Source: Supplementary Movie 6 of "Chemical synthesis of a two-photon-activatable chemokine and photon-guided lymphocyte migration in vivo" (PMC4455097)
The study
The authors chemically made hCCL5, a caged form of the human chemokine CCL5 that is inactive until 720-nm two-photon light removes its cages. They use it to study how mouse T cells respond to a chemokine source, and what PI3K activity does in this.

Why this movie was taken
It is one of two movies paired with a figure comparing untreated T cells with cells treated with 100 nM wortmannin, a PI3K inhibitor. The printed caption says untreated, but both movies carry the same caption, so this may be the wortmannin one; treatment is unsure. In vitro-activated mouse CD8+ T cells lie on an ICAM-2-coated dish in medium containing hCCL5. Single panel, greyscale, apparently transmitted light. The red line marks the uncaging light path; the small red dot on it is not explained. Uncaging starts at the second minute and then runs in sync with imaging. Clock 0:00:00 to 0:57:26 (h:mm:ss), 324 frames, about 10.7 s apart if evenly spaced. Scale bar 25 µm.

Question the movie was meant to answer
Do the shape, movement and position of the T cells change after uncaging along the line begins, and if so how and when?

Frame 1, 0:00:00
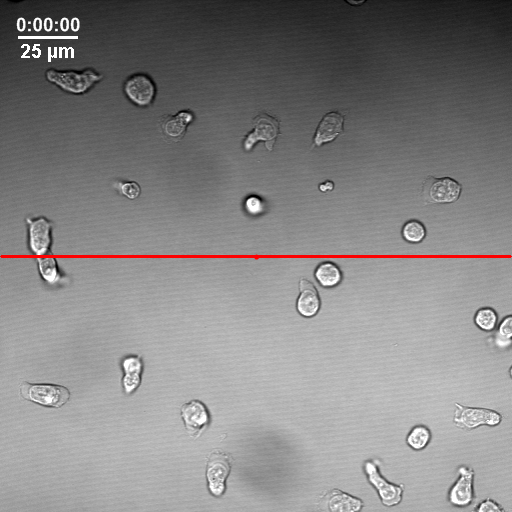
These are activated mouse CD8+ T cells, which crawl by amoeboid movement. Actin polymerisation pushes out a thin lamellipodium at the front, the integrin LFA-1 grips the ICAM-2 on the dish, and myosin contraction pulls in the narrow rear, or uropod. In other work, CCL5 acts on activated T cells mainly through CCR5, a Gi-coupled receptor. Its signalling can activate PI3K, whose lipid product PIP3 helps bias actin assembly toward the chemokine source. Here the chemokine is present everywhere but caged. Two-photon light will release active CCL5 along one line, from which it should diffuse outward as a gradient, testing whether the cells repolarise and migrate toward it. If this is the wortmannin movie, they would have to do so with PI3K inhibited.

Uncaging is still two minutes away, so this is the baseline. Many cells are already spread and polarised, with flat, ruffled veils opposite compact or tapered ends, so ICAM-2 and their activated state probably suffice for polarity without uncaged CCL5. Others are round and smooth-edged, probably weakly attached. The fronts share no clear direction, and cells lie scattered on both sides of the line, a few already beside it. The tiny two-lobed body is probably a dying cell or fragment. A single frame cannot show who is crawling.

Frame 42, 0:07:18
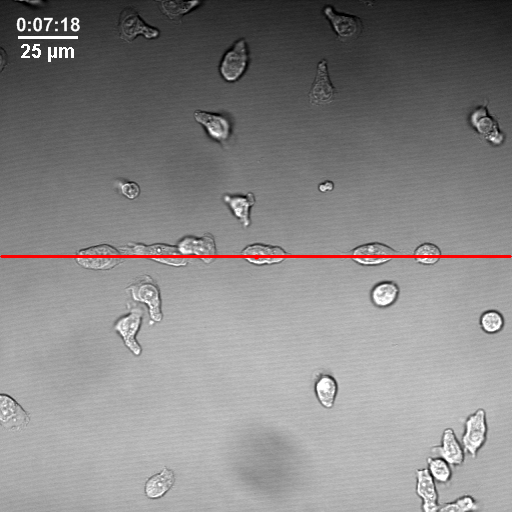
The T cells near the line now turn onto it and flatten along it, as expected if uncaged CCL5 activates their receptors and strengthens LFA-1 grip on ICAM-2. The clearest responder sat round and still about 10 µm above the line through the baseline. By 2:19, some 20 s after the stated start, it becomes oval; by 2:51 it reaches the line front first. So being round did not mean being unresponsive, and a response this fast fits signalling to existing actin. Its veiled neighbour, already descending obliquely, swings its front straight toward the line. Another cell, already approaching from below, lies stretched along the line by 3:01, and about six touch it by 7:18. Because the source is a line, actin probably pushes out along both directions of it, giving elongated rather than one-fronted cells.

Attraction reaches further too: a cell from below arrives by about 5:09, and two more follow, veils facing the line and uropods trailing. Several cells above also point broad fronts toward it. Two round cells below barely respond, probably through poor adhesion or low receptor levels, and a distant group shows no shared turn. If this is the wortmannin movie, PI3K is not strictly needed for capture.

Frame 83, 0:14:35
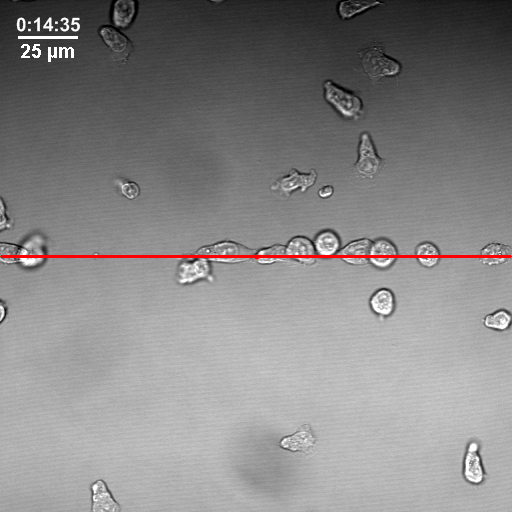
The line now both holds the T cells and guides their traffic. Spread cells slide along it in either direction, so the left stretch empties while a chain builds up in the middle; none clearly crawls away from it. Probably a cell sitting on a line of CCL5 meets a steep drop across the line but little gradient along it, so it can migrate lengthwise without leaving.

Recruitment continues: both veiled cells from below arrive by 12:06, another from below by 11:02, and the small triangular cell from above by 13:20.

Several captured cells then lose their flat shape. One rounds up by 9:47 and another by 12:06, while others sit raised against neighbours. Weakened LFA-1 adhesion, receptor desensitisation, crowding or light damage could each explain this.

Range looks limited. One cell descends from above, then stalls about 30 µm short from 11:02; another travels parallel to the line, weakening my earlier reading of fronts above. Distant cells still wander. One formerly round cell below has polarised without approaching.

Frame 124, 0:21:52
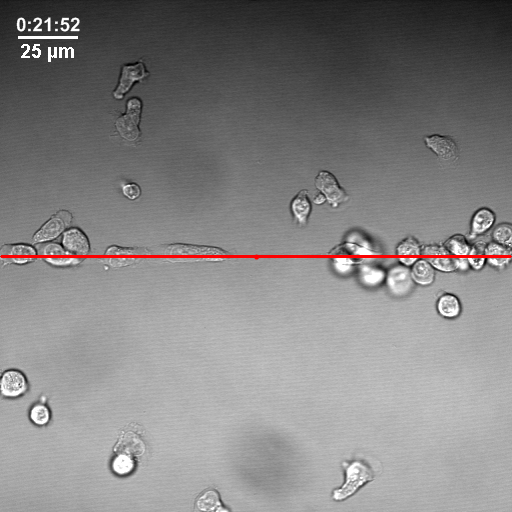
Recruitment now clearly reaches further than I suggested: a T cell about 80 µm above the line turns, descends at nearly 20 µm/min and lies flat on it by 20:38. A follower farther left arrives by 21:52, and the closer cell above the growing cluster by 19:23. Their broad fronts lead, as expected if receptor signalling biases actin assembly up a CCL5 gradient that has probably spread since uncaging began. Two cells from below also join the right-hand cluster by 20:38.

The response remains uneven. One cell at similar distance below crawls sideways and slightly away, another above veers off, and the stalled cell has edged only slightly closer.

On the line, flat cells keep gliding while the middle chain moves rightward and thickens. By 17:04 some round cells sit below the line, out of focus, so they have probably lifted off the ICAM-2 and are being pushed or carried by crawling neighbours. The round cell below drifts the same way without approaching, so fluid drift may contribute.

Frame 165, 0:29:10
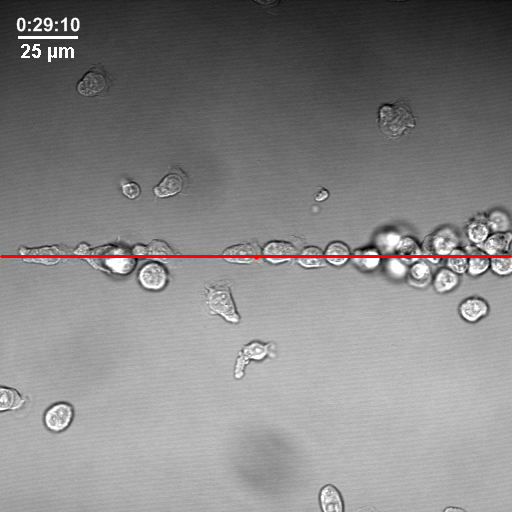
The T cells are still being drawn in nearly half an hour after the start, so the CCL5 signal probably remains steep enough to steer actin at their fronts. The two cells waiting above the line descend by 23:07 and lie flat along it by 24:22, so the stalled cell was delayed, not unresponsive. One from the upper right joins the cluster by 24:22, one from the upper left arrives by 25:36, and a polarised cell from below closes in at about 15 µm/min.

A round cell below reaches the line's edge by about 27:55 while attached to a crawling cell, suggesting towing.

Capture is not absolute: a cell touching the left group seems to end about 30 µm above the line, front facing away, so my earlier "none crawls away" no longer holds. Another distant cell leaves the field.

Flattening is also temporary. One new arrival appears round by 29:10, consistent with desensitisation, crowding or weakening adhesion. The chain keeps shifting rightward past a stationary small body, so this is not stage drift.

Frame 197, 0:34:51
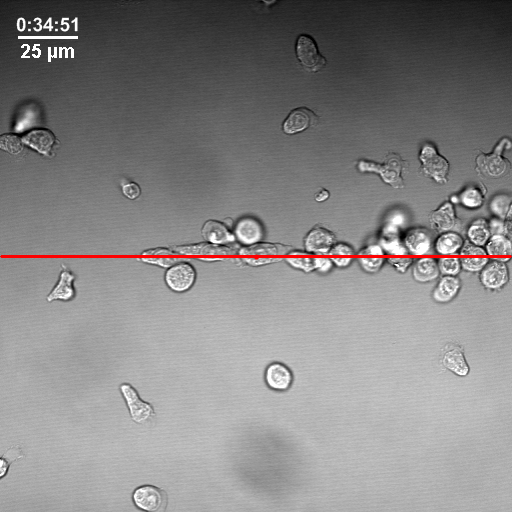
The line still recruits T cells, but it is leaking more clearly. A joined pair from the upper right descends at roughly 15 µm/min and reaches the cluster by 34:51, and a cell from below joins by 33:58. Another cell above rounds up by 32:01, then repolarises and heads for the line after 33:58, so CCL5 can probably still reset a stalled front.

The leak includes a fresh arrival. The cell closing in from below reaches the line by 29:42, crosses it and flattens along its far edge by about 30:25. From 31:07 it sends out a new veil away from the line, leaves by about 31:50, and is about 35 µm above by the end. The earlier deserter is now beyond 50 µm, and two polarised cells at lower left also crawl away. Rapid desensitisation or a flattening gradient could explain these losses.

Flat cells glide about 50 µm rightward, emptying the left stretch, with a rounded cell riding above them. A smooth, unattached-looking cell below travels about 90 µm rightward, and a tiny floating speck above the line drifts the same way at about 22 µm/min. Fluid flow is therefore real, and the chain's shared direction need not be chemotaxis.

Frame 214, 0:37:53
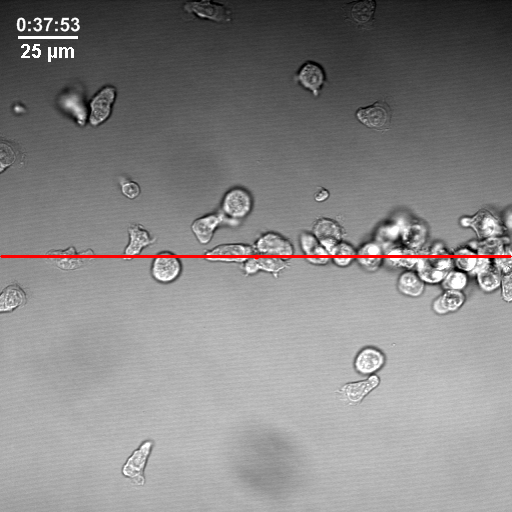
The line still captures T cells some 36 minutes into uncaging, so usable CCL5 cues probably remain. Three cells about 35-40 µm above the right-hand cluster converge and join it by 37:21, one trailing a long uropod. It is probably the deserter I reported at 35 µm, so leaving can be reversible. A cell from the upper left descends nearly 50 µm in three minutes and lies flat along the line by 37:53, refilling the emptied left stretch.

Its former partner instead crawls away, apparently towing an out-of-focus body. One cell from below crosses the line by 36:49 and continues upward, so contact alone does not ensure capture. The farther deserter stays nearly 60 µm away, and two cells below retreat further.

The smooth round cell moves steadily rightward at about 12 µm/min, as fluid drift predicts, while a crawling neighbour moves left against it. Another round cell beside the line edges left, so adhesion or cell contacts probably resist any drift there.

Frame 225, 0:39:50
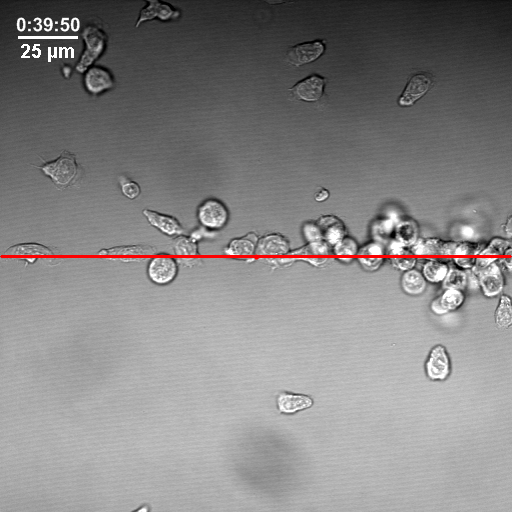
The line is still exchanging T cells, capturing some while others leave, so the CCL5 cue probably still works locally without holding everyone. At far left, a cell from below reaches the line by 39:07 and lies flat by 39:50, while a captured neighbour stretches and glides about 24 µm rightward.

The triangular cell crawls down to the line and spreads there, drawing its round companion leftward by a thin link. That supports towing by cell-cell adhesion.

Losses continue: one cell at the left pulls clear, and another leaves the underside of the right-hand cluster, its narrow end trailing toward it. A cluster body blurs out of focus, probably lifting off the ICAM-2. Farther cells show no shared turn.

The smooth round cell below keeps moving rightward at about 15 µm/min but becomes angular, then tapered, from 39:07, weakening my pure-drift reading; it is probably reattaching or crawling. In the upper-left pair the two partners swap roles between 38:35 and 39:18: the out-of-focus body comes down into focus as an elongated crawler, while the former crawler rounds up, still touching it. Grip on ICAM-2 is therefore quickly regained or lost, and the towed cell can become the tower.

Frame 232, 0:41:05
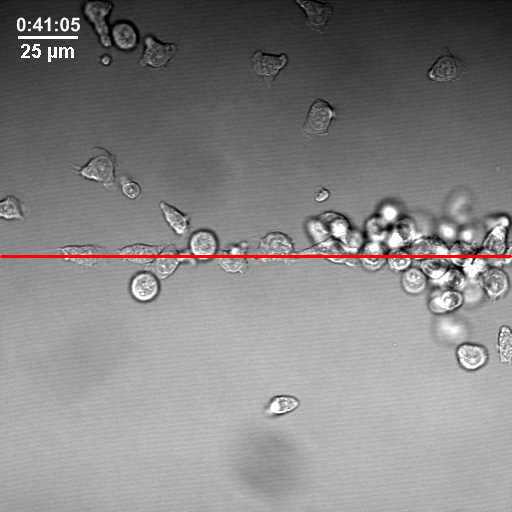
The line still holds and attracts some T cells, but farther out they share no direction, so usable CCL5 steering is probably now local or uneven. The flat cell at far left glides another 22 µm rightward along the line, roughly 18 µm/min. A cell entering from the right joins the cluster, and one above the mid-line descends about 12 µm. Its neighbour crawls left, another above retreats, and the cell that left the cluster's underside moves 13 µm farther, narrow end trailing.

The triangular cell crawls leftward, its linked round companion drawn 12 µm down to the line, mostly before 40:33; this strengthens towing. Another smooth round cell below shifts about 10 µm left and away, probably pushed by the triangular cell. At upper left, a round cell travels beside an elongated crawler, again suggesting towing.

The tapered cell below keeps moving rightward but rounds up after 40:43, so its reattachment was at best brief. Drift remains possible, though not as the sole cause of movement.

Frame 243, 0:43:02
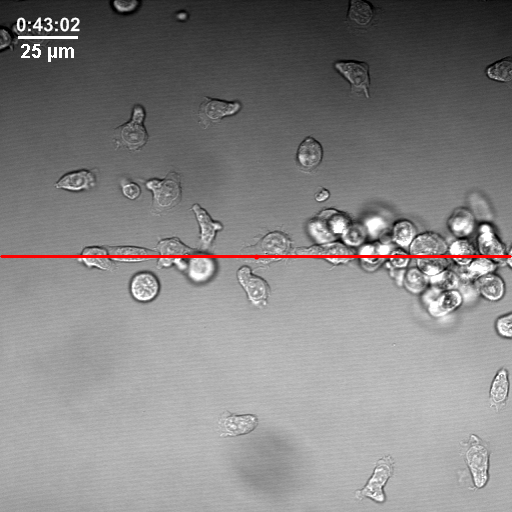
The line probably still steers T cells from well beyond its edge, so my view that the CCL5 cue had become local now looks too narrow. Four cells roughly 60-100 µm above it move 15-33 µm closer; the fastest, at about 17 µm/min, leads with a broad front and trails a long uropod. The response is still loose: one of the four turns parallel after 41:58. Two cells entering from below also advance, veils foremost.

Capture remains reversible. One cell peels off the line after 41:26 and ends about 12 µm below, uropod toward the line, while the cell from the cluster's underside retreats another 19 µm. The far-left cell crawls away too.

The round companion stays joined to its towing cell by the thin stalk as the tower spreads back over the line. Between 41:26 and 42:30 it swings across to the underside and goes slightly out of focus, as a cell held by a neighbour but not by ICAM-2 would; their adhesion is lasting. Some cluster cells sharpen into focus, probably settling lower. A small upper-left body and the smooth cell below both move up and rightward, as drift would predict, but a nearby round cell stays still.

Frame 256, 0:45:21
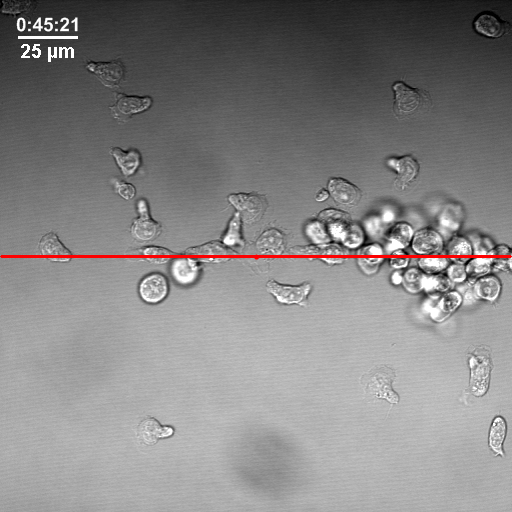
The line still steers distant T cells from both sides, though no newcomer has flattened on it yet. Five cells come 36-40 µm closer at about 16-17 µm/min: one at left, now almost at the line, two converging on the right-hand cluster from above, and two from below, still about 50 µm away. Their uropods mostly trail, as expected if CCL5 signalling keeps actin assembly at the line-facing front. A rounded cell above repolarises after 43:45 and crawls about 16 µm closer.

Below the cluster, one of these approaching cells passes the retreating one around 44:06, in nearly the same place. Opposite responses there weaken a flattened gradient as the sole cause of leaving; the retreating cell is probably desensitised. Other cells crawl parallel to the line, and the leftmost captured cell glides 18 µm left and begins lifting its front off it.

Upper cluster cells blur, probably piling onto neighbours rather than gripping ICAM-2.

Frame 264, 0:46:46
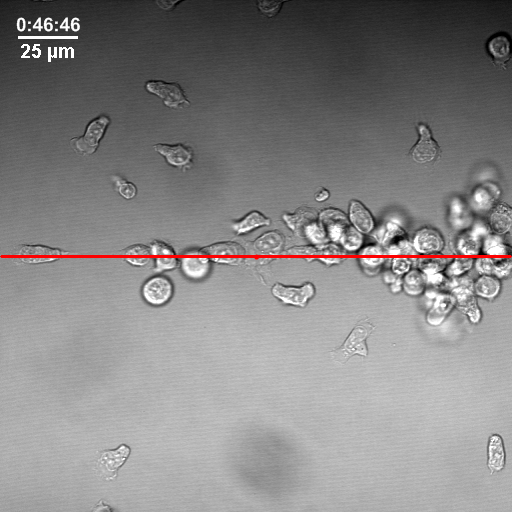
The T cells steering toward the line now arrive. The approaching cell at left reaches it between 45:53 and 46:14, its long uropod shortening as it pulls in beside a flat cell. One cell above the right-hand cluster joins by about 46:14, its narrow rear last, and one from below by 46:35 at about 20 µm/min. Their directed fronts fit persistent CCL5 guidance. The newcomers remain compact among neighbours, probably because occupied substrate limits flattening.

Recruitment continues behind them: another cell above descends about 20 µm, uropod trailing, while one below comes a similar distance. Yet others at upper left crawl mainly parallel to the line, and a lower-left cell crawls about 20 µm obliquely, ending roughly 11 µm farther away, so responsiveness probably still differs between cells.

The leftmost captured cell, which I reported lifting its front off, instead flattens along the line again by 46:46, so that detachment was temporary. Blurred cells extend farther above the cluster, probably carried by neighbours rather than gripping ICAM-2.

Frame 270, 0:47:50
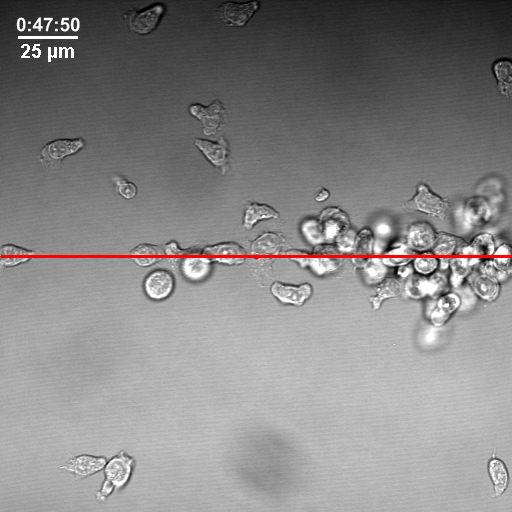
The line continues to draw in T cells from both sides at full crawling speed, so CCL5 steering is still working about 45 minutes into uncaging. The cell below the right-hand cluster covers about 25 µm and touches its underside by about 47:39, dragging a forked uropod. The cell above descends about 22 µm and almost reaches the cluster. Its uropod thins, then shortens after 47:29, as expected when myosin pulls in the rear.

Cells already there also settle. The previous arrival from below pulls its tail into the cluster, and the left newcomer stretches along the line, so my note that newcomers stay compact was premature.

Farther out, responses remain mixed. Three cells from the top and upper right edge move closer, while the upper-left ones crawl largely parallel to the line. At lower left, a newcomer advances about 15 µm and meets the earlier retreater, which turns sideways, perhaps deflected by contact. A lower-right cell crawls about 9 µm away.

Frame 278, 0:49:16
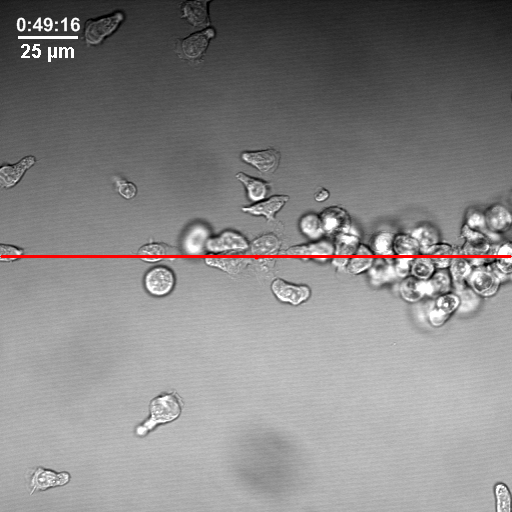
The line is still recruiting T cells from both sides. The cell above the right-hand cluster touches it by 48:22, then flattens and slides rightward along its upper edge into a group of cells, probably because neighbours block its way to the line. The forked-tailed cell below pulls in as its uropod shortens.

Farther out, the lower-left newcomer breaks contact with the retreater and heads obliquely toward the line at about 23 µm/min, uropod behind, while the retreater crawls about 17 µm away. Contact with another cell therefore did not reset the newcomer's polarity. Two cells above the mid-line, in the group I called largely parallel, now come 14-18 µm closer; others at upper left move mainly sideways.

At the left group, a flat cell glides rightward along the line while a round one passes over to the upper side and blurs, probably lifted by its crawling neighbours. A lone round cell below barely moves, which argues against strong drift now.

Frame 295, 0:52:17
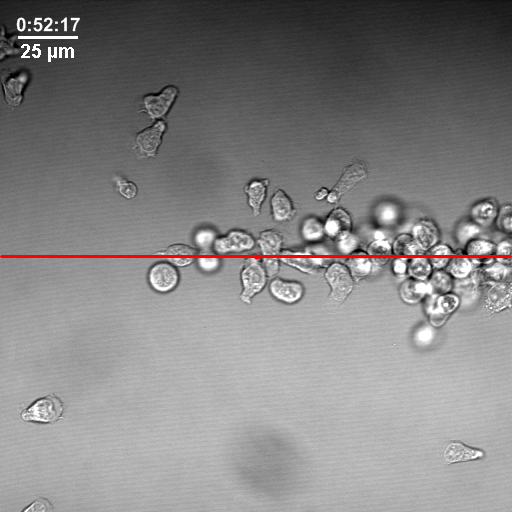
The line's pull on T cells is uneven: one cell completes a long approach while others at its edge stall. The lower-left newcomer travels about 64 µm at roughly 21 µm/min and reaches the middle group by about 51:45, uropod shortening, so CCL5 guidance probably persists. Two cells from the top descend about 40 µm in tandem, fronts leading.

Just above the mid-line, however, three cells stop about 20-25 µm short. One crawls along the cluster and by 51:45 points its broad front up and away. Crowding or receptor desensitisation could explain this. A cell entering at lower right crawls parallel to the line.

In the left group, a T cell probably divides. The long-rounded companion that was towed by a stalk elongates by 49:27, narrows at its waist from about 50:50 and is two similar round bodies by 52:17, the order expected of spindle elongation and an actomyosin furrow. In other adherent cells, mitosis weakens grip on matrix and strengthens grip on neighbours (PMC10104879), which would explain why it stayed lifted yet tethered.

Out-of-focus bodies swing above and below the cluster, probably tethered to it but free of ICAM-2, while a flat cell spreads out from its underside.

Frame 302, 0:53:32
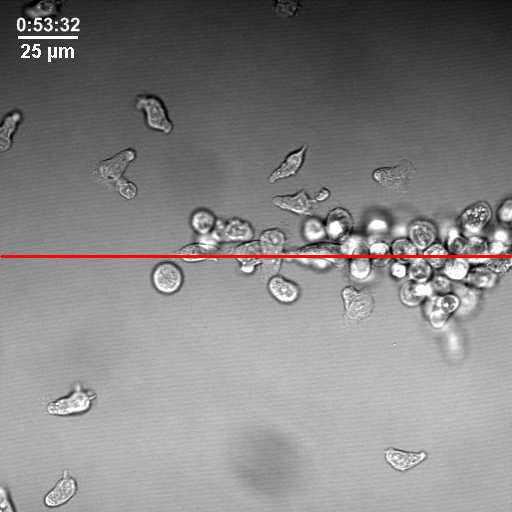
The line no longer dictates one direction to the T cells around it: some are drawn in while neighbours at similar distances leave. The lower-left newcomer pulls its body and uropod up onto the line, and a flat cell under the right-hand cluster moves about 12 µm up to it. But the flat cell I saw spreading from the underside crawls off, doubling its distance to about 20 µm, veil outward and uropod toward the cluster.

Of the three stalled cells above, one retreats about 13 µm farther, one turns sideways, and the one pointing away swings its front round to run along the cluster. Crowding alone poorly explains active retreat, so desensitisation or a flatter gradient is more likely.

Farther out, the tandem pair splits, its leader descending obliquely while its follower stays and reorients. The lower-right cell crawls parallel to the line at about 20 µm/min, so motility itself is intact. The probable daughter cells stay side by side, rounded and off the substrate; neither has respread, so they cannot yet respond to the line by crawling.

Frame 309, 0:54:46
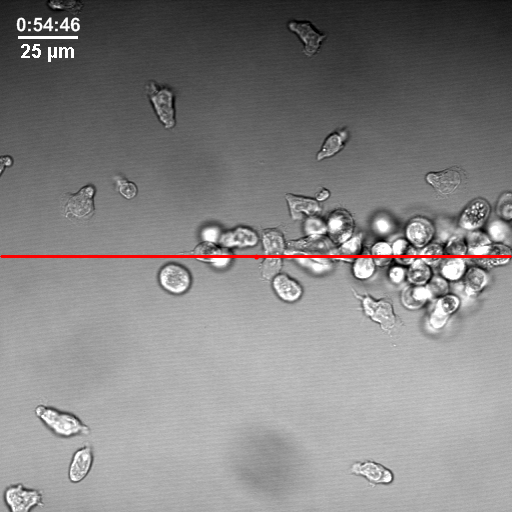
The line now sorts T cells poorly at its edge: none visibly joins it, yet crawling continues at full speed. Above the right-hand cluster, a broad-fronted cell runs parallel to the line at about 18 µm/min, while a spindle-shaped one moves obliquely away. The cell nearest the mid-line pushes lobes down among its neighbours but barely advances, so crowding probably still limits access there.

Below the cluster, the departing cell splits its veil into two lobes by 54:04-54:25, then commits to the rightward one and drags thin retraction fibres. Such competition between actin fronts suggests only a weak directional cue, through desensitisation or a shallow gradient.

Farther out, steering persists. The upper-left leader comes about 16 µm closer, pulling clear of the small body that has stayed fixed there since the start; a top cell descends 13 µm, and a lower-left cell rises 11 µm. Its neighbour swings round abruptly after 54:25, probably pivoting after losing adhesion.

The probable daughters shift rightward with the flat cell beneath, probably carried, and remain adjacent.

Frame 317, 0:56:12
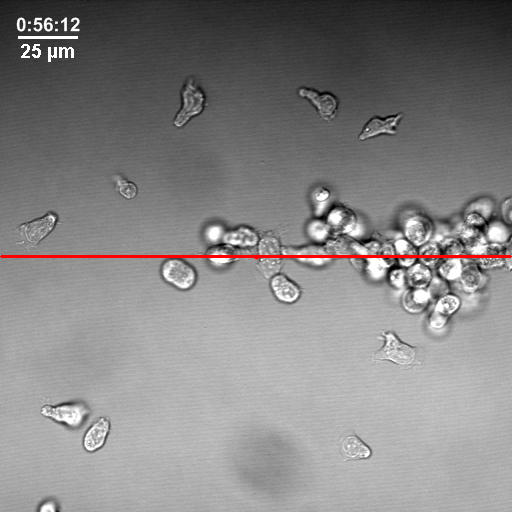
The line can still capture T cells near the end of the movie. The broad-fronted cell running along the right-hand cluster swings into it by 55:29, then pulls in its uropod by about 56:01. Its parallel run was therefore probably a search for access past crowded neighbours, not loss of the CCL5 cue as I implied.

Farther cells also steer inward. The top cell descends about 27 µm at roughly 19 µm/min, uropod trailing, and the upper-left leader comes about 12 µm nearer. The lower-right cell, until now parallel, repolarises after 55:18 and moves about 11 µm closer, so its front remained steerable.

Other cells still leave: the spindle-shaped one travels about 22 µm obliquely away, and the deserter below retreats about 18 µm, consistent with desensitisation.

The smooth round cell just below the line, which ignored the cue for half an hour, lengthens steadily from nearly round to about 1.4 times as long as wide. This is probably anaphase elongation, so mitosis could explain its late failure to crawl. The cell nearest the mid-line narrows and blurs by 56:01, probably losing ICAM-2 contact, while a flat cell glides rightward along the line.

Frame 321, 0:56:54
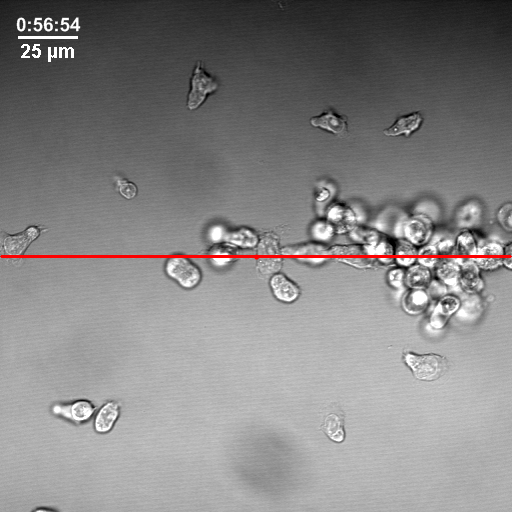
The line still orients some T cells' fronts about 55 minutes into uncaging. The upper-left leader crawls about 9 µm obliquely, and its veil meets the line by 56:54 with the uropod behind it. The lower-right cell comes about 12 µm closer at roughly 17 µm/min, confirming its repolarisation. The top cell slows to about 12 µm/min while its front broadens.

Others ignore the cue. The deserter below retreats another 14 µm at full speed, its two rear projections merging into one uropod behind a broad veil, so its motor is intact and its receptors are probably desensitised. A cell at the top also backs away. The spindle-shaped cell now runs parallel to the line rather than away from it.

The elongated round cell below the line begins to pinch at its middle, as a cleavage furrow would.

Within the cluster, a flat cell stretches along the line from 56:22 to 56:54, while a bright rounded neighbour shifts from below the line to its upper side, probably pushed aside. Blurred bodies emerge along the cluster's upper edge, suggesting that crawling cells keep displacing others off the ICAM-2.

